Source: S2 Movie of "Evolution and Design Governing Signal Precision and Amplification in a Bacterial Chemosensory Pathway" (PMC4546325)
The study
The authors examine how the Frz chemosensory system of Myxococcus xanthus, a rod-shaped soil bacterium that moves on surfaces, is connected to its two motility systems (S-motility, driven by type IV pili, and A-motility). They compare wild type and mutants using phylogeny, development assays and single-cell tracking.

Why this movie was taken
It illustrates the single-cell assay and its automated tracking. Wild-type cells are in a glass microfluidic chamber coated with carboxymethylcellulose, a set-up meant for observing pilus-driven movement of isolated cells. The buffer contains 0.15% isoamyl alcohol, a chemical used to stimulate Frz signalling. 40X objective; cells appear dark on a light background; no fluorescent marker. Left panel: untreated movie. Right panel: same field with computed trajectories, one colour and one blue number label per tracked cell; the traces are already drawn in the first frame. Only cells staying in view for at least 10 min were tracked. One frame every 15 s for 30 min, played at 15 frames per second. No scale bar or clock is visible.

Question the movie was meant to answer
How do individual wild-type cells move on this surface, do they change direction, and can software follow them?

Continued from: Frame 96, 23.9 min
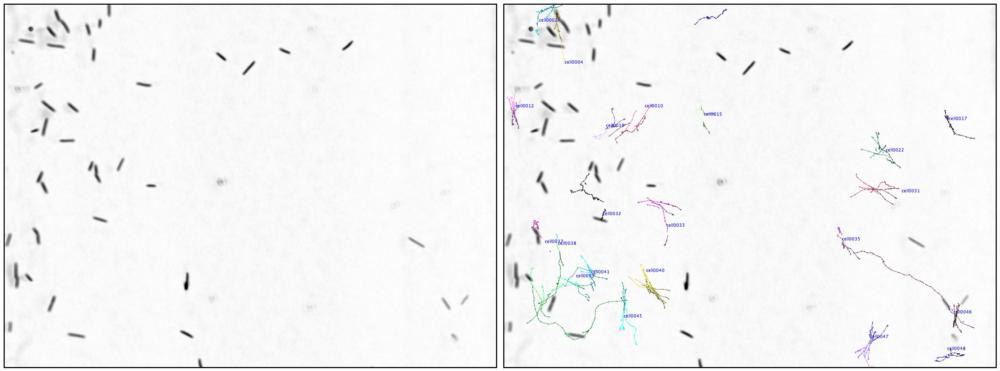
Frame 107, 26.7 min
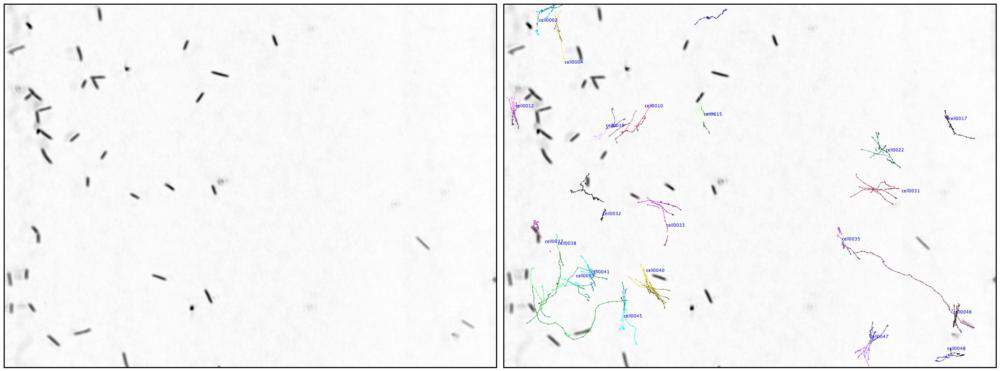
Standing up is becoming common and can repeat almost in place, so landing need not start a new run. About one cell image in ten is end-on or strongly foreshortened here, against one or two in a hundred over the first 20 min. In the pair beside cell 40's trace, the lower rod is nearly end-on at 24.5 min, flat at 25.0 to 25.2, and shortened again at 25.7 and 26.7, lowering in between; the upper rod also rises repeatedly. Pili probably keep one pole anchored while the body loses and regains its grip. In other work, cells with less exopolysaccharide stick less firmly and stand more often (PMC4731782), so a weakening surface hold could explain the rise, but this is a guess.

Tipping can also mask a reversal. A top-centre rod stands at 24.5 min, lands touching its neighbour by 25.0, then retreats the way it came by 26.2; pole switching or rotation while upright would explain this equally well.

Two isolated rods between cells 32 and 33 tip near 24.5 min, then run several body lengths. Above cell 32, the three-cell cluster disperses. Near cell 12, however, one pair holds from about 24.5 to 26.2 min, changing from a T to a V, so contacts often outlast half a minute.

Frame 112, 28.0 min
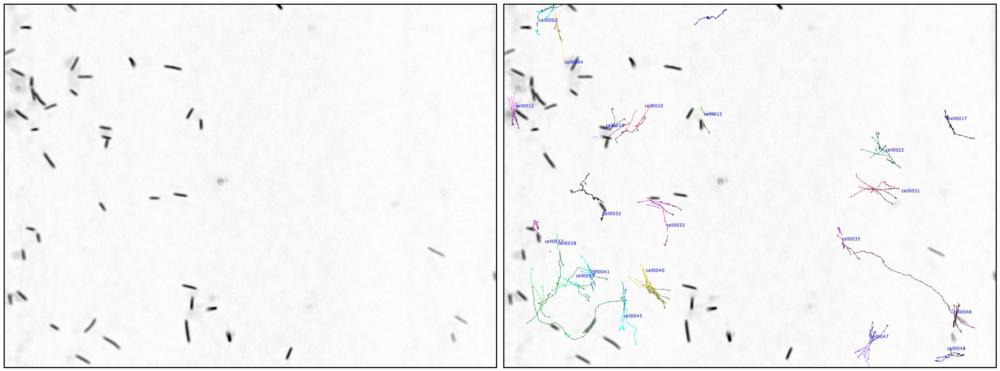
Runs dominate this interval and mix the population again: moving cells still had the same end in front a minute later in about 95% of comparisons, against about a third in the first 18 min. Between cells 10 and 33, one isolated rod glides steadily for about four body lengths without switching poles, while the rod it approaches, near cell 15, creeps the opposite way. These opposed paths again argue against drift. Near cell 10, a rod leaves its V, travels toward two slower cells and swings across; by 28.0 min all three are clustered, two forming a T. Other rods glide in from the lower edge, so newcomers also change the local density.

Standing cells usually need several swings to settle. A rod end-on at 26.7 min is flat by 27.0, turns to a new heading in each of the next frames, then shortens again by 28.0. An isolated rod above cell 33 stands by 27.0, lowers and pivots, and is flat only at 28.0. Pili probably regrip around one anchored pole. The neighbour advances and slows without tipping, so the difference lies in each cell's own attachment rather than the shared medium.

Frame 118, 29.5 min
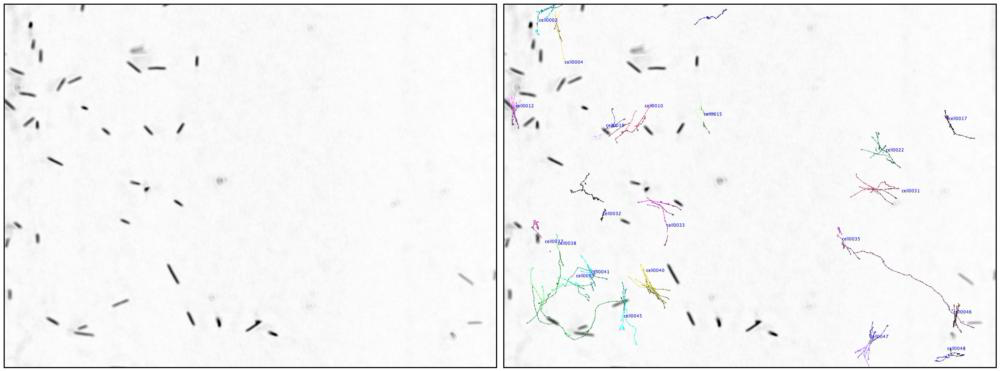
Pilus attachment now seems to fail further in one cell, as it did briefly in another at 20.9 min. The rod ahead of the top-centre horizontal cell, which had already stood and shortened again, is end-on at 28.2 min and tilts down at 28.5, but instead of settling it turns grey by 28.7 and is a broad smear from 29.0 on. It has probably lifted out of focus while one pole stays tethered, letting the body sway faster than each exposure; full detachment is less likely because the smear barely shifts. Meanwhile another rod glides about five body lengths from the upper edge to the horizontal cell, without reversing.

Contacts dissolve widely. Near cell 10, the trio parts by 28.7 min, and one member travels on to a tipped cell above cell 33. That cell had met its neighbour at 28.5 and separated by 29.0. The V near cell 12 folds into a sharp corner at 28.7, then breaks within 15 s, as if tension were released. Near cell 15, two rods pass in opposite directions and keep separating, which suggests that contact need not trigger reversal.

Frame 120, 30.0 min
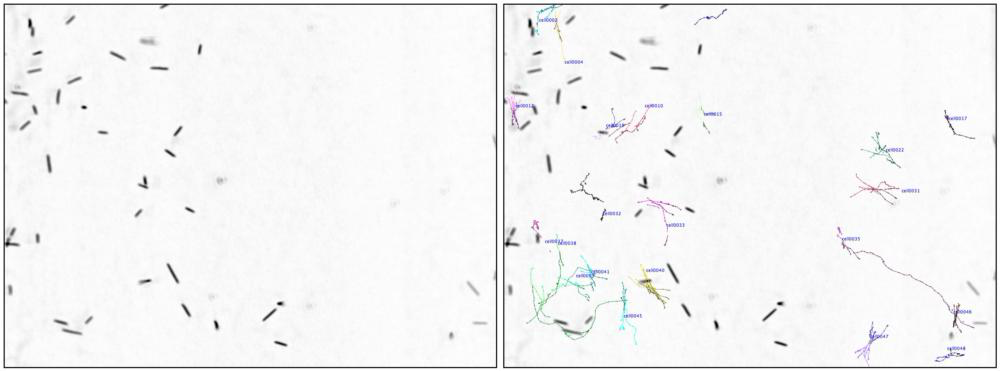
One cell changes course by standing up, again blurring the line between reversal and tipping. The top-centre rod that had run to the horizontal cell is end-on by 29.7 min, more than a body length away from its former tip, and lies flat by 30.0. It has retreated, but whether the pulling pole switched or the cell rotated while upright cannot be seen. Another rod, between cells 12 and 32, turns from a shallow to a steep heading within 30 s while staying flat, as expected if pili pull one end sideways.

The tipped cell above cell 33 joins ends with the newcomer from the dispersed trio by 29.7 min, while its former neighbour moves on alone, so a released cell soon finds another contact.

No rods remain on the traces of cells 22 and 31: cell 22 has run off the upper edge, and cells 31 and 35 lie near the far edge, beyond their drawn paths, so all three outran their tracking. Polarity switching, pivoting and tipping all redirect wild-type cells here, but switching dominated the first 18 min and has since become rare. The frames alone cannot say whether Frz signalling faded or the surface changed.

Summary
*Myxococcus xanthus* S-motility works by extending type IV pili from one pole, attaching them and retracting them. In other work, Frz signalling moves MglA and pilus activity to the opposite pole, reversing the cell. Neither pili nor proteins are visible here.

From the first minutes, rods glided lengthwise, stalled and backed out without turning around (cell 33, about 1.8 min; cell 10, about 4.0 min). Reversals were frequent until about 18 min: cell 31 switched every 1.2 to 1.5 min between 11.6 and 17 min. Then behaviour changed. Cell 31 ran for about four minutes, and after 20 min moving cells still had the same end in front a minute later in almost 90% of comparisons, against about a third before 18 min. Cells also pivoted while flat, often bowing first (cells 31 and 47, 9.3-9.6 min), sometimes as they switched poles (cell 33, 3.3 and 13 min). Some shrank to end-on spots and landed on new axes, probably standing on one pole; this rose from one or two cell images in a hundred to about seven after 20 min. Crowded cells touched and separated repeatedly. Neighbours moving oppositely argue against simple drift.

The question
The movie largely answers this. It clearly shows that individual wild-type cells move along their long axis and reverse: cell 33 near 1.8, 7.7 and 9 min, and cell 31 near 12.9, 14.4, 15.6 and 17 min. Pivots and probable tipping also redirect them. The study's companion movies help: *aglQ* cells, which lack A-motility, shuttle in the same way in isoamyl alcohol, so this movement does not need the A-motility engine, whereas *romR* cells rarely reverse and run on (the legend of that movie does not mention isoamyl alcohol).

Software can follow flat, isolated cells: the fan-shaped traces match repeated back-and-forth runs. Coverage is incomplete, however. Cell 33 left its trace by 11.1 min and cell 31 by 16.6 min, many rods have no trace, and most rods lie off the traces at 30.0 min, so the late runs are underrepresented. Without untreated or *frz* mutant cells, Frz's contribution and the effect of isoamyl alcohol cannot be judged.

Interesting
1. Reversals become rare after about 18-20 min while cells keep moving, and cells far from any neighbour change too. Frz may adapt, isoamyl alcohol may be lost, or the surface may change. I am fairly sure of the switch; the cause is a guess. The *aglQ* cells kept reversing for most of their 30 min, so it is not inevitable in this chamber. Test by renewing isoamyl alcohol in flow, imaging MglA-YFP, and comparing *frzE* and FrzCD-methylation mutants.

2. Cells probably stand on one pole and land on new headings (13.4-13.9 min; beyond cell 12, one stayed upright or foreshortened from 20.4 to about 26 min). This could be a reorientation mode separate from Frz switching. Cells with less exopolysaccharide stand more often in other work (PMC4731782), so looser grip could explain the late rise. I am fairly sure of standing, less of the pilus mechanism. Test with *pilA*, *pilT* and exopolysaccharide mutants, three-dimensional imaging and labelled poles, which would also reveal reversals hidden by standing.

3. Contacts usually let go, sometimes abruptly, and a touching pair can move together (21.7-22.4 min). Pili may pull on a neighbour's exopolysaccharide. Joint movement is visible, but its source is uncertain. Test by mixing labelled wild type with exopolysaccharide-deficient or *pilA* cells, and comparing contact times and reversals.

